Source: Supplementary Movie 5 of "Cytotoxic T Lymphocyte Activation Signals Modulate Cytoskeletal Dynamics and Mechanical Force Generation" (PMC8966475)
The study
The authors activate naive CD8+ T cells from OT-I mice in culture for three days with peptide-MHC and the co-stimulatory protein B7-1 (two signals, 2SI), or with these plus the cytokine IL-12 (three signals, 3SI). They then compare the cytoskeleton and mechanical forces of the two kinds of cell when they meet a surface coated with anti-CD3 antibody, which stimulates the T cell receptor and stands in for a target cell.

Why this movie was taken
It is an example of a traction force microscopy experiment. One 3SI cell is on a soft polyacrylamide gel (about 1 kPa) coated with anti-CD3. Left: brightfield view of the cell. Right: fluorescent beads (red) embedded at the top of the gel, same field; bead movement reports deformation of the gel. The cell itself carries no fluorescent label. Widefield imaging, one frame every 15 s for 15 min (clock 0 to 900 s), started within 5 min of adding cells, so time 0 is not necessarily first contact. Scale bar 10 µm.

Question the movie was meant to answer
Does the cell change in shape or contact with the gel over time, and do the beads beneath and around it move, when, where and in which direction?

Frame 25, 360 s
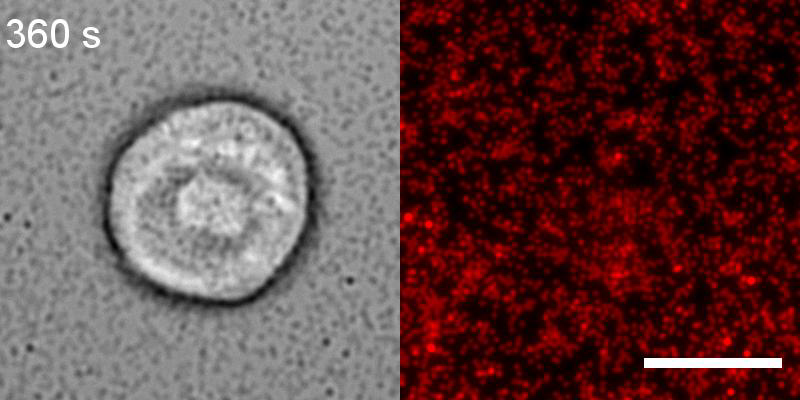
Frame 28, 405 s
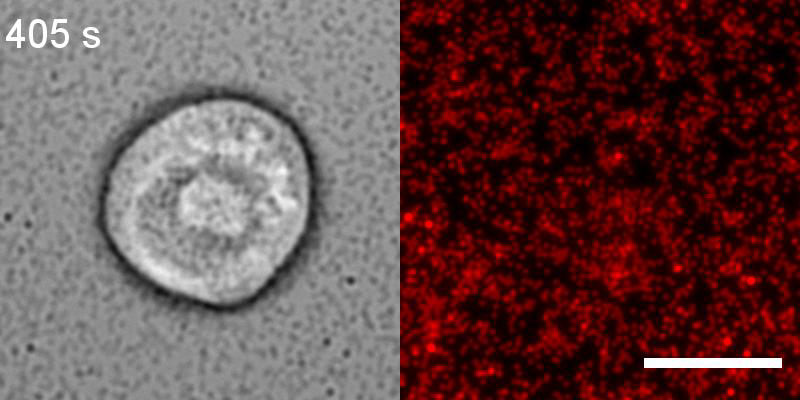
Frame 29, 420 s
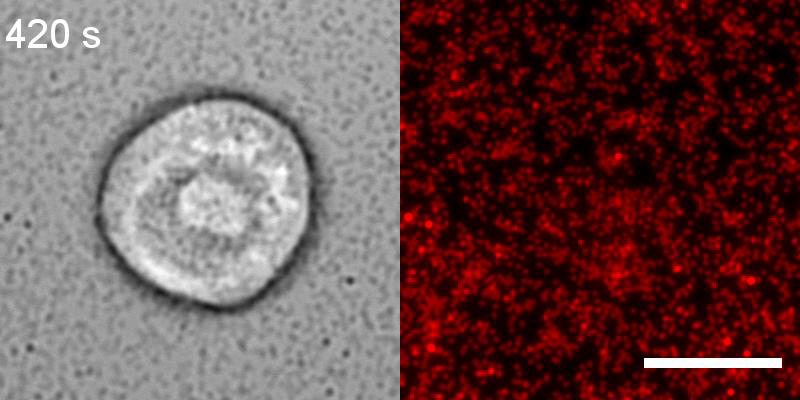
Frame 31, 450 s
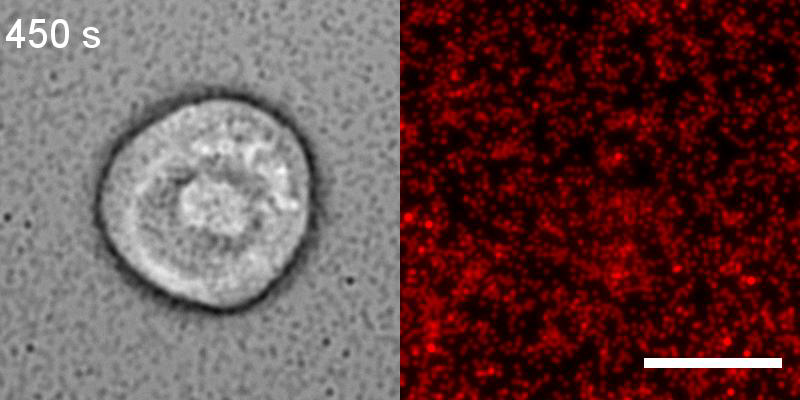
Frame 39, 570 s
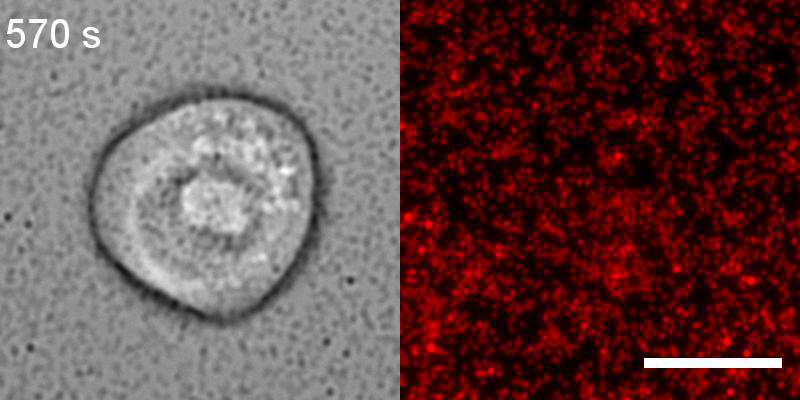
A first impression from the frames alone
Traction is lost while the footprint grows fastest. The notes' bead estimates peak near 0.12 µm inward at 405 s, hold near 0.09 µm to 570 s, then fall to 0.04 µm at 810 s and 0.02 µm at 900 s. The margin advances fastest from 690 to 810 s and never retracts. Established: protrusion is opposed by retrograde flow and myosin tension. Inference: the cell passes from a gripping phase to a low-traction, sheet-like phase, either because contraction falls or because receptor-actin coupling slips. The first predicts slower actin flow during the late spreading, the second unchanged or faster flow. Either way, contact area would be a poor proxy for mechanical engagement in such cells.

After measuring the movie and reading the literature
Killer T cell eases grip while still spreading
In one filmed killer T cell on a soft antibody-coated gel, the rim pulled the gel inward for about seven minutes, then eased most of that added pull over the last five to six minutes while its outline kept growing, fastest at about 13 minutes.

This is one cell in one movie. Three tests could not be run: absolute traction (the relaxed-gel image is not in the file), repetition in other cells, and separation of lost contraction from slippage or stripped antibody. Cause and generality are therefore untested.

A killer T cell that meets an anti-CD3 surface spreads and drags it inward with an actin-myosin ring. The first reader claimed that this drag fades as spreading is fastest. The pixels agree. The outline grows from about 160 to 262 µm², fastest at 690-810 s, with no local retraction. Rim beads move inward by up to 94 nm near 405 s, stay near 83-93 nm until 570 s, and relax to 38 nm at 810 s and 17 nm at 900 s. All 12 sectors are lower at 900 s than at 405 s; bead tracking and a second template agree. Cell-free control centres stay within 9 nm.

In traction terms, inward force added since frame 2 falls from 4.3 to 1.4 nN and the outer zone's contractile moment by 69%, under every mask and smoothing tried. The ring's peak stays at 7-8.5 µm while the mean margin moves from 7.2 to 9.1 µm, and newly covered gel is not gripped more strongly late on.

Several measurements limit the claim. Gel beyond the cell stays pulled inward until about 720 s, so whole-cell loss begins later than the rim suggests, and some outward relocation of pull is likely. The net moment nears its starting value partly because interior beads move outward, by up to 59 nm. Summed traction change falls only by a third. Frame 2 is not stress-free: the paper's average already starts near 3 nN. A truly low-traction phase is thus not shown. Spreading was accelerating while pull still rose, and slowed after 810 s while pull fell. Sectors that advance more do not lose more pull (p 0.47). The trends overlap in time without proven coupling. The interior motion is most simply release of early pull (inference); outward pushing, reported on soft particles, is possible.

The source paper does not report this. Fig 5E's mean rises through 15 min, and the cells in Fig 5D and S6A strengthen to 12 min; S6C shows some vehicle-treated cells losing force later. The nearest opened paper, PMC13614940, shows CTL force peaking after 300 s and then declining; fibroblasts protrude with very low traction. What remains new is the pairing of fading pull with accelerating spread in one CTL: a modest new case of known behaviour.

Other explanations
1) Gripping ring relocates outward at constant force. FOR: predicts outward interior change and prolonged far-field pull to 720 s. AGAINST: inward force falls 4.3 to 1.4 nN, outer-zone moment falls 69%, and the peak radius lags the margin. Sole cause 0.07; contributor before about 720 s, likely.
2) Anti-CD3 stripped from the gel or receptors internalised (antibody put on poly-L-lysine-coated gel). FOR: would relax gel under a still-contracting cell. AGAINST: smooth loss all round and continued spreading, neither decisive. Untested, 0.2.
3) Drift, focus or magnification. AGAINST: drift within 5 nm; radial profile peaks at the rim and decays outward; nulls at most 9 nm; sharpness ratio inside/outside 0.85-0.94. A brightfield brightness jump near 420 s has no bead-brightness counterpart. 0.03.
4) Normal forces leaking into the in-plane signal. FOR: interior bead sharpness dips mid-movie and recovers; CTLs indent soft particles. AGAINST: small coupling in a thick, near-incompressible gel (established). Sole cause of rim trend 0.05; contributor to the interior pattern 0.2.
5) Outline shows flattening cell body, not contact. Brightfield cannot exclude this; it weakens 'footprint' and the exact spreading rate, not the bead decline. No contact label, untested.

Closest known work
NEAREST, PMC13614940 (passages opened): primary CTLs on anti-CD3 polyacrylamide gels pull inward; in the plotted cell, total force peaks above 1 nN after 300 s and then falls gradually as F-actin recovers across the synapse. SAME: cell type, stimulus, inward pull, rise then fall. LEFT AS NEW: in one cell, the fall coincides with accelerating growth of the outline, the pulling ring lags the edge, and interior gel moves outward. I did not find area against force in the passages read.
PMC2581916 (passages opened): spreading fibroblasts have a continuous-protrusion phase with very low traction and a later high-force phase. SAME: fast spreading with little traction. DIFFERS: cell type, opposite order.
PMC6946705 (passages opened): CTLs on soft pMHC/ICAM-1 particles show outward shear inside the contact and a pulling rim. DIFFERS: geometry and ligands.
PMC9389945 (passages opened): review noting distinct dynamic stress and energy patterns in T cells.
PMC7049817 (abstract only): tension sustains synapse symmetry. Hui 2015 (PMC4325839), likely the closest older work, was not available, nor was a second id tried; novelty is therefore incompletely tested.

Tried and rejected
Drift, magnification and focus as causes. Choice of template: frame 61 agrees. Moving-band artefact: fixed bands agree. Mask, regularisation and scale-bar edge: moment fall survives all 12 settings. Pure ring relocation. Sector coupling of advance and loss: none detected, p 0.47, n = 12. My first wording that contraction 'returns almost to its start' was narrowed: the interior's outward part produces much of that net value. Actin and myosin movies viewed but not used for mechanism: other cells, glass, no forces, possible bleaching.

